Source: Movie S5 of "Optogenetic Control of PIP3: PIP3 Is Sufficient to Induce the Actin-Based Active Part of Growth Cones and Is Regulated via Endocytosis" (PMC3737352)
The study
The authors built a PI3K photoswitch. Blue or violet light makes a cytoplasmic PHR-iSH protein, which binds the PI3K catalytic subunit, attach to a membrane-anchored partner (CIBNcaax), so that PIP3 can be made at a chosen place and time. They use it in cultured mouse hippocampal neurons.

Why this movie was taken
It belongs to the experiments switching on PI3K locally at neurite tips. One growth cone of a stage 2 neuron is shown, expressing the photoswitch and AktPH-mCh (plasmid #3). The single greyscale channel is AktPH-mCh, a red fluorescent probe that binds PIP3 and is otherwise cytoplasmic. Images were taken every 10 s; the printed clock (min:s) runs from -05:00 to 20:00. From 0 min the red circled area receives 405-nm laser light (10% power, 0.1 Hz, for 20 min), marked by the '405nm' label. No scale bar is visible in the two frames seen.

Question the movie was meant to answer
Does local PI3K activation affect the shape and movement of the neurite tip, or the level and distribution of the AktPH-mCh signal, and if so how, when and where?

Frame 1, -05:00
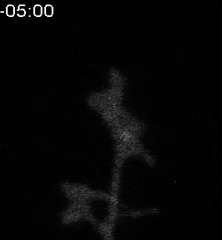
This neurite tip of a stage 2 hippocampal neuron, before any axon is specified, ends in a growth cone whose actin-rich margin normally pushes out and withdraws while microtubules fill the neurite shaft. In other cells and neurons, PI3K converts PIP2 in the plasma membrane into PIP3, which recruits PH-domain proteins such as Akt and some Rac activators and so favours actin assembly; phosphatases such as PTEN remove it. Here the photoswitch should still be off, with PHR-iSH and its bound catalytic subunit in the cytoplasm, away from CIBNcaax at the membrane. Light will bring them together locally, testing whether PIP3 alone can reshape the tip.

Five minutes before illumination, AktPH-mCh is dim and spread through the growth cone, shaft and side processes, with no bright rim or patch at the leading margin, as expected of a mostly cytoplasmic probe over low PIP3. The somewhat brighter spot in the proximal growth cone probably reflects thicker cytoplasm, though some local PIP3 cannot be excluded. The growth cone is already spread, with blunt lobes and a forward projection, so it has protruded without the switch. The broad, flattened side expansion along the shaft offers a comparison within the same neurite. A single frame cannot show how much the tip moves unprompted.

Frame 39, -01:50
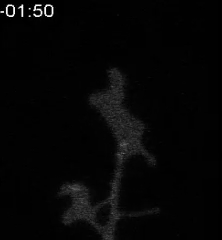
Before any light, this neurite already remodels its edges, most strongly in the side expansion. That expansion's upper bridge to the shaft slides down and merges with the basal connection by -03:50. It then raises a finger by -03:30, forks by -03:10 and sends out a broad arm with a spread head by -02:40. A pointed process on another heading follows at -02:20, then collapses within 10 s to a squat lobe. Thin strands reach the shaft again from -03:20. Such speed fits cycles of actin assembly and retraction, probably without microtubule invasion. The growth cone keeps its outline and makes no net advance; a thin process grows from its tip at -04:50, sweeps sideways and folds into the side lobe by -04:00.

AktPH-mCh stays dim and diffuse at the tip. In the expansion it flares to about three times its usual level along the arm at -02:30, for one image only, most likely as the spread head folds up, though brief endogenous PIP3 is possible. The growth cone's proximal spot is not fixed thick cytoplasm: it travels rearward through the neck and into the shaft by -02:50, and another appears higher up by -02:30, perhaps a travelling fold or vesicle cluster. Any light effect must exceed this baseline of brief flares and rearward-moving spots.

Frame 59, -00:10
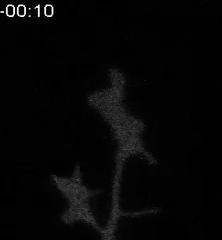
The side expansion keeps cycling through protrusion and collapse while the growth cone stays almost still, so the actin machinery in one neurite is much more active at one site than another without the switch. The expansion sends out a long finger by -01:20, which bends over at -01:10 and by -01:00 forms a broader tapering process curved back toward the shaft's base. It withdraws most of this by -00:30 and bears three short spikes by -00:10. The steady change of heading fits one process swinging over rather than being replaced. Its upper strand to the shaft is lost by -01:20, leaving only the basal connection; the later spike toward the shaft is probably new.

AktPH-mCh brightens at the expansion's top at -01:50 to -01:40 and again at -00:50, then fades, which fits folded or thickened lamella, though brief endogenous PIP3 remains possible. The neck spot has also faded. The growth cone thus reaches illumination with diffuse probe, no bright margin and no net advance.

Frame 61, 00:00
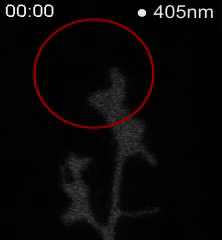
The photoswitch is now getting its first light, but the growth cone does not yet respond. The illuminated area takes in its distal half, with the forward projection and blunt side lobe, and the space ahead. The proximal growth cone, shaft and side expansion lie outside, as internal comparisons. Both distal lobes keep their outline, and AktPH-mCh stays dim and diffuse with no rim. That is reasonable: in other cells PHR binds CIBN within seconds of light, but PI3K must then make enough PIP3 to hold the probe at the membrane, and this image may precede or coincide with the first pulse.

The side expansion, meanwhile, changes markedly within 10 s: the spike at its top gives way to a broad, forked head on a neck, with a thin strand alongside, and the spike toward the shaft is gone. Being outside the target and so early, this is most likely its continuing spontaneous actin-driven remodelling rather than a light effect.

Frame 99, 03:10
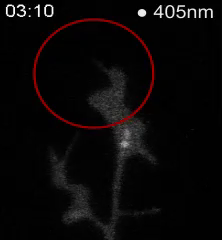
The growth cone now gains AktPH-mCh before it changes shape, the first candidate response to PI3K activation. From about 01:30 the diffuse signal climbs, and by 03:10 it is roughly a fifth above its pre-light level in the illuminated half and a third or more above it in the proximal half outside the target. Outline and area hardly change, and neither the shaft nor the side expansion brightens. This fits PIP3 capturing cytoplasmic probe, with PIP3 or activated PHR-iSH spreading rearward, although growth-cone thickening is not measured.

Small intense foci add to this rise. One appears in the illuminated half by 00:50, reaches the target's border by 01:50 and fades. A second arises beyond the border at 01:40, while the first is still visible, and sits at the neck by 02:00. A third, in the proximal growth cone, is brightest at 02:50 and is two patches by 03:10. They are therefore separate foci, not one spot carried rearward, and could be PIP3-rich ruffles or vesicles; the neck spot before light means spontaneous foci remain possible.

The leading margin gains no bright rim and does not advance. By 03:10 the forward projection has a faint, thin process, probably a filopodium, but similar ones came and went before light. The unlit expansion extends a long process by 01:00, then shortens and forks, continuing its spontaneous cycling.

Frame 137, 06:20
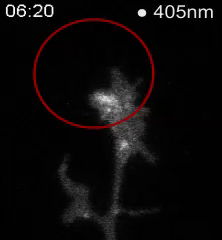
The illuminated half of the growth cone now breaks from its quiet baseline, and its change of shape follows the rise in AktPH-mCh. The diffuse signal is already about 40% above its pre-light level at 04:20, while the area is unchanged until about 04:30. The side lobe then extends a pointed process by 04:40, the unlit proximal half puts out another, and by 05:10 the forward projection has spread into a broad sheet. This order fits PIP3 rising first and branched actin assembly following, probably through PIP3-recruited Rac activators. By 05:30 the sheet has split into lobes, one reaching the target's edge. The growth cone covers nearly half as much area again as before light until 06:00, then loses about half of that gain by 06:20, leaving a ragged, spiky margin.

AktPH-mCh forms a sharp bright ridge inside the sheet at 05:20, with faint lamella beyond it. The ridge hooks round at 05:30 and shrinks to a patch by 05:50. A straight bright band crosses a new faint sheet at 06:00, then collapses onto the side lobe by 06:20. These fit dorsal ruffles or folds, which PIP3 may enrich, but no volume marker separates the two.

The proximal focus blurs, re-forms by 04:30 and settles at the neck, which weakens the idea of steady rearward transport. The unlit expansion cycles as before, with only a small bright spot at its basal connection, favouring a local light effect.

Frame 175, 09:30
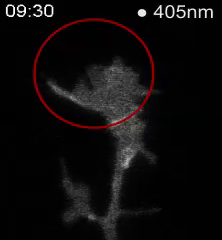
The illuminated growth cone now goes through repeated rounds of sheet-like protrusion and collapse, so the first spread was not an isolated event. The bright side lobe shrinks by 06:50, leaving an intense focus at its base, and long thin processes, probably filopodia, reach out on both flanks by 07:10. From 08:00 a second broad sheet grows from the flank beside the target's border and spreads outside it, and by 08:30 the growth cone covers more than twice its pre-light area. That sheet curls into a bright edge at 08:50 and a focus by 09:00. A process on the opposite side, present from 08:40, widens, and by 09:30 the distal half forms a wide fan, slightly ahead of its earlier margin. This fits PIP3-driven Rac activity and branched actin. Because much of the new sheet starts outside the lit area, PIP3 or activated PHR-iSH has probably spread rearward.

AktPH-mCh is brightest where sheets fold or collapse, so thickness contributes. Yet the flat sheets are themselves roughly one and a half times as bright as the tip before light, although the growth cone is more spread. That favours probe accumulating there, probably on PIP3, unless new cytoplasm has also thickened the sheets.

The unlit expansion makes fingers and keeps a small spot at its base, but gains no comparable sheet or overall brightness, strengthening the case for a local response.

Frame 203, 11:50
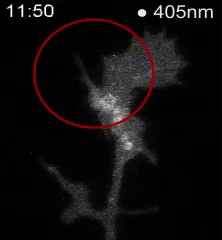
The illuminated growth cone keeps cycling, and now throws out its largest sheet yet. The fan stays broad until 09:50, narrows and reaches forward by 10:00, breaks into separate arms with a brightly curled side lobe by 10:10, and re-forms by 10:40. Between 11:30 and 11:50 a broad, spiky-edged lamella spreads well past the target's edge, bringing the growth cone to nearly three times its pre-light area. This fits Rac-driven branched actin, the spikes probably being filopodial bundles. Activated PHR-iSH or PIP3 carried with the membrane could sustain growth beyond the light.

AktPH-mCh forms a bright ridge inside the re-formed sheet at 10:40, strengthens at 11:00, then gathers at the sheet's base opposite the later advance. This resembles a ruffle folding inward, so brightening does not always require whole-sheet collapse. The new lamella has no bright rim, yet is about as bright as the presumably thicker shaft and nearly twice as bright as the tip before light, hinting at membrane-bound probe. The neck focus persists.

The unlit expansion only extends and shortens its fingers, as before.

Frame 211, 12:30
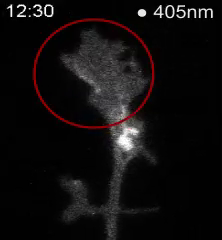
The illuminated growth cone redirects its protrusion instead of simply collapsing. Between 12:00 and 12:10 the part of the lamella beyond the target withdraws, while new sheet fills the gap between its arms. By 12:20 the distal margin carries a bright arc of AktPH-mCh, probably a ruffle folding back. It is gone by 12:30, leaving small gaps nearby in a broad, ragged sheet now within the lit area. Fast actin assembly, probably Rac-driven, and retraction thus run at different edges at once.

AktPH-mCh at the sheet's base condenses into a rounded patch with a brighter rim by 12:10, then fades as the neck focus, outside the target, grows and becomes intense by 12:30. The rim resembles a circular ruffle or macropinocytic cup, which are PIP3-rich in other cells. This sequence revives rearward transport of PIP3-rich or folded membrane, which I had discounted, though separate local recruitment is possible. The neck does not obviously widen, but its height is unseen.

The unlit expansion only bends and shortens its finger.

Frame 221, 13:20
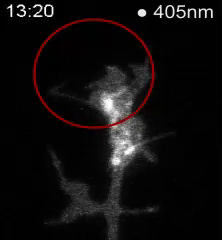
The illuminated growth cone loses its broad sheet in about half a minute, so even strong protrusion under sustained light is not stable. The margin draws in as concave arcs between pointed corners by 12:50, suggesting contraction or actin disassembly against a few remaining adhesions, and by 13:00 most of the distal sheet is gone. Protrusion does not stop: a thin side process, probably a filopodium, extends by 12:40, and from 13:10 a residual curved arm broadens at its tip into a small new lamella.

AktPH-mCh rises at the sheet's base as the margin withdraws, from a loose patch at 12:40 to an intense focus by 13:20. Folded membrane and returning cytoplasm probably contribute, alongside possible PIP3-rich ruffles. The neck focus breaks up and its brightest parts end nearer the shaft, modestly supporting rearward movement, while the surrounding neck brightens and looks fuller.

A thin process appears from the neck at 13:20. The unlit expansion grows two long processes but stays dim.

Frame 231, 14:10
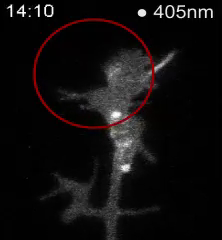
The illuminated growth cone rebuilds the sheet it has just lost, within about 40 s, so the collapse did not exhaust its protrusive machinery. The residual arm and central lobe join into one sheet by 13:30. Thin processes, probably filopodia, fan out by 13:50, and by 14:00 lamella fills in around their bases, fitting renewed branched actin assembly. By 14:10 the sheet is a rounded lobe leaning to one side, while the opposite processes have shortened.

The intense AktPH-mCh focus at the sheet's base shifts rearward by 13:30, then becomes compact and nearly stalls inside the target. Because it outlasts re-expansion, it is not just a passing collapse fold; a persistent fold or macropinosome-like vesicles are possible. The neck dims overall, while its rear focus creeps toward the shaft, so any rearward transport is uneven. A slender process beyond the target brightens from 14:00, perhaps a curled sheet edge or PIP3-rich membrane.

The unlit expansion only rearranges its fingers and stays dim.

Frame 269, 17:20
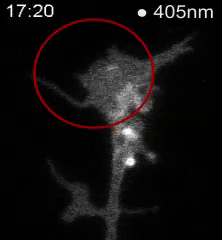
The illuminated growth cone keeps shifting protrusion from side to side. The slender bright process beyond the target opens into a sheet with one bright edge by 14:40, supporting a curled lamella edge. By 15:10 that sheet is gone and another, also edged brightly, has spread on the opposite side. A spiky fan then forms and spills past the target by 16:10. Its centre collapses by 16:50 while the outlying part survives on a stalk, then re-spreads by 17:20 as the outlier thins to a forked process. This fits recurrent, probably Rac-driven actin assembly with little net advance.

AktPH-mCh brightens in the collapsing centre and partly persists at the base. The base focus creeps to the target's border by 15:40 and enters the neck by 16:50, where it enlarges: the clearest case yet for rearward transport, perhaps of macropinosomes or folded membrane. The rear focus stays compact but drifts slightly tipward, so it is not steadily moving toward the shaft.

The unlit expansion only reshapes its fingers, remaining dim.

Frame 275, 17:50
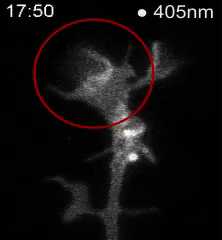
The illuminated growth cone now extends and folds its membrane at the same time. Its sheet spreads forward and sideways by 17:30, but by 17:40 the opposite flank has withdrawn, leaving separate processes. AktPH-mCh then gathers into a hooked ridge by 17:50, with very faint lamella still beyond it. The ridge is therefore probably a dorsal ruffle or folded sheet, rather than a PIP3-rich leading edge. The faint part may be extremely thin or lifted out of focus.

Beyond the target, the forked process shortens and brightens by 17:40, then opens within 10 s into a faint fan with a bright edge, again fitting a lamella that curls and unrolls.

The neck focus stays put but broadens into a bar beneath a rounded side lobe. This cup-like outline suggests local ruffling or macropinocytosis, so not all neck signal need arrive from the tip. A thin process also grows from the neck's other side. The rear focus again drifts slightly tipward. The unlit expansion only bends its finger and stays dim.

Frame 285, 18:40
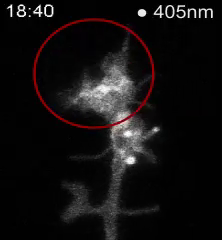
The illuminated growth cone withdraws much of its spread membrane after one last large, faint sheet, but keeps nearly twice its pre-light area. The hooked ridge gives way by 18:00 to a straight, bright band across a gap, probably the folded edge of a tearing or withdrawing sheet. By 18:10 the outlying lobe beyond the target has been drawn into the lit half, leaving AktPH-mCh bright at its base; faint strands on that flank are probably retraction fibres. A very dim sheet spreads at 18:20, taking the outline to about three times its pre-light area, but most of it is gone by 18:30, as a filopodium-like spike reaches forward. By 18:40 the compacted growth cone is brighter overall, with a central ridge, fitting thickening and folding, though added membrane PIP3 cannot be separated.

The neck's bar splits by 18:00 into discrete foci, which could be macropinosomes pinching from a cup or just a ruffle breaking up. One focus stays put, others fade, and the rear focus drifts back toward the shaft, so it wanders rather than being carried steadily. A bright-tipped side process appears at the neck by 18:40. The unlit expansion shortens its finger and stays dim.

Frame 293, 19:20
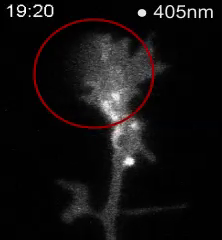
The illuminated growth cone re-expands into a broad sheet within about 40 s of its partial withdrawal, so its protrusive machinery still works after 19 min of light. A thin, ragged lobe pushes forward by 18:50, lamella fills in between outlying processes by 19:00, and by 19:20 a serrated fan reaches close to the target's far edge, with points just beyond one side, restoring about 2.7 times the pre-light area. This fits renewed branched actin assembly, probably Rac-driven, while a side lobe with a curled, bright edge at 19:10 is largely withdrawn by 19:20.

AktPH-mCh dims as the sheet spreads, so folding or thickness helped make the compact body bright, but the sheet remains nearly twice as bright as the tip before light, which fits probe retained on membrane PIP3. The central ridge condenses into a patch that moves rearward and separates into foci leading toward the neck, consistent with folded membrane or macropinosomes carried back. A dark pocket with a bright edge in the neck by 19:20 could be a large vacuole or simply a fold; the rear focus stays put.

The shaft's unlit thin process lengthens steadily, probably as a filopodium, without forming a sheet; the unlit expansion changes little.

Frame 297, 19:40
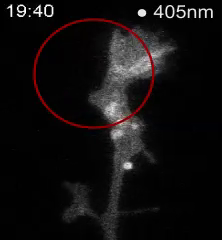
The illuminated growth cone swings its protrusion to one side within 20 s, again moving the site of actin assembly rather than advancing as a whole. By 19:30 one flank of the fan has withdrawn while the front reaches the target's far edge. By 19:40 the sheet spreads well past the target on the opposite side, and the region behind it has narrowed to a stalk, probably through contraction or loss of adhesion.

AktPH-mCh marks a bright oblique band running to a pointed tip beyond the target. Dim lamella lies on both sides of the band, so it is probably a dorsal ruffle or folded sheet, though locally raised PIP3 remains possible.

The base foci merge into a broader patch. The neck's dark pocket is lost by 19:30 and its bright edge condenses into a focus by 19:40, favouring a transient fold or closing cup over a lasting vacuole. The rear focus shifts slightly toward the shaft.

The shaft's unlit thin process now retracts, and the unlit expansion shortens its upper finger; both stay dim.

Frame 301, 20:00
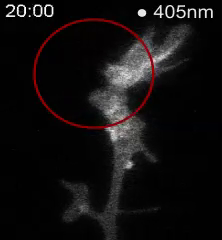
The illuminated growth cone ends its 20 min of light still protruding and withdrawing at once. Its front pulls back from the target's far edge, and the distal sheet contracts into a thicker, brighter body that settles toward the base, shortening the stalk. Beyond the target, the bright AktPH-mCh band lengthens by 19:50, then widens into a dim lobe with one bright edge by 20:00, so it was more likely a folded sheet unrolling than a fixed PIP3-rich zone. The lamella beside it shrinks to a thin process, probably a filopodium or retraction fibre.

The base and neck foci blur, and the long-lived rear focus dims, so it is not a permanent deposit. The unlit expansion only re-extends a finger.

Overall, AktPH-mCh began to rise in the growth cone about 1.5 min after light onset, some three minutes before the first sheet. Repeated, probably Rac-driven sheets then left the growth cone more than twice its pre-light size, with protrusion reaching further out on average but no steady advance of the neurite. That early rise, and sheets brighter than the tip before light, favour PIP3-bound probe, although folds and thickness shape the brightest spots. Without recovery or light-only controls here, reversibility and a direct effect of 405-nm light stay untested.

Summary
In this stage 2 neurite, light should bring PHR-iSH and its PI3K catalytic subunit to CIBNcaax, raising PIP3, which in other cells favours Rac-driven actin assembly. Before light (-05:00 to 00:00) the growth cone stayed nearly still with dim, diffuse AktPH-mCh, while the side expansion remodelled spontaneously and flared once, at -02:30. After onset, foci appeared from 00:50 and the diffuse signal rose from about 01:30, reaching roughly 40% above its pre-light level in the illuminated half by 04:20 with unchanged area. Only then, at about 04:30–05:10, did the first sheet spread. Repeated protrusion and partial collapse followed: the growth cone reached more than twice its pre-light area at 08:30 and nearly three times at 11:50, shrank to about 1.4 times by 13:10, rebuilt by 14:10, approached three times again at 16:10, fell to nearly twice at 18:40 and re-expanded by 19:20. After the first sheet it never returned to its pre-light size. Protrusion switched flanks and often crossed the target's border. AktPH-mCh gathered in ridges, folds and neck foci, and flat sheets also stayed brighter than the tip before light. The unlit expansion made mainly fingers and hardly changed in overall brightness.

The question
Largely answered for this growth cone. AktPH-mCh rose first, from about 1.5 min, in both the illuminated half and the adjoining unlit half; shape changed about three minutes later, from quiet to repeatedly spreading sheets and filopodium-like processes (compare -05:00 and 03:10 with 12:30 and 17:50). Total probe signal in the illuminated area rose about sevenfold and the growth cone ended more than twice its original area, while the unlit expansion kept its earlier behaviour. This supports a local effect on signal, shape and movement, with larger, further-reaching protrusion but no steady outgrowth of the neurite. The rise at constant area and the bright flat sheets favour PIP3-bound probe, but thickness was not measured and the brightest ridges and foci may be folds. AktPH also binds PI(3,4)P2 (PMC8355319). In a companion movie of the same study, a lit growth cone likewise brightened, most at its base, and dimmed gradually after the light moved elsewhere. One cell here, without a light-only control or recovery period, cannot establish cause or reversibility.

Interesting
1. The neck accumulates intense foci outside the target (12:30, 17:50), sometimes after foci move rearward from the growth cone; one spot also moved rearward before light. They could be macropinosomes, actin-rich ruffles or locally made PIP3. In macrophages, AktPH concentrates at the base of ruffles after macropinosomes close (PMC8355319), and in a companion movie Rab5a signal gathers in the base of a lit growth cone. The accumulation is clear; its identity is not. Fluid dextran, an F-actin marker and a PIP3-blind AktPH mutant, imaged in three dimensions, would distinguish these.

2. Sheets form and collapse repeatedly under continued pulsed illumination, suggesting delayed inhibition, weak adhesion or limited membrane supply. I am confident of the cycling, but not of a regular period or cause. Rac and RhoA sensors, myosin II inhibition and stickier substrates could test these ideas.

3. The unlit shaft widens from about 8 min, is roughly a third wider by 12:40 than before light, and stays so, while its AktPH-mCh signal also rises by about half or more. Cytoplasm, membrane or microtubules might be entering the neurite, though spontaneous change cannot be excluded. I am confident of the widening and unsure of its link to PI3K. A volume marker, EB3 comets and light-only controls would test it.

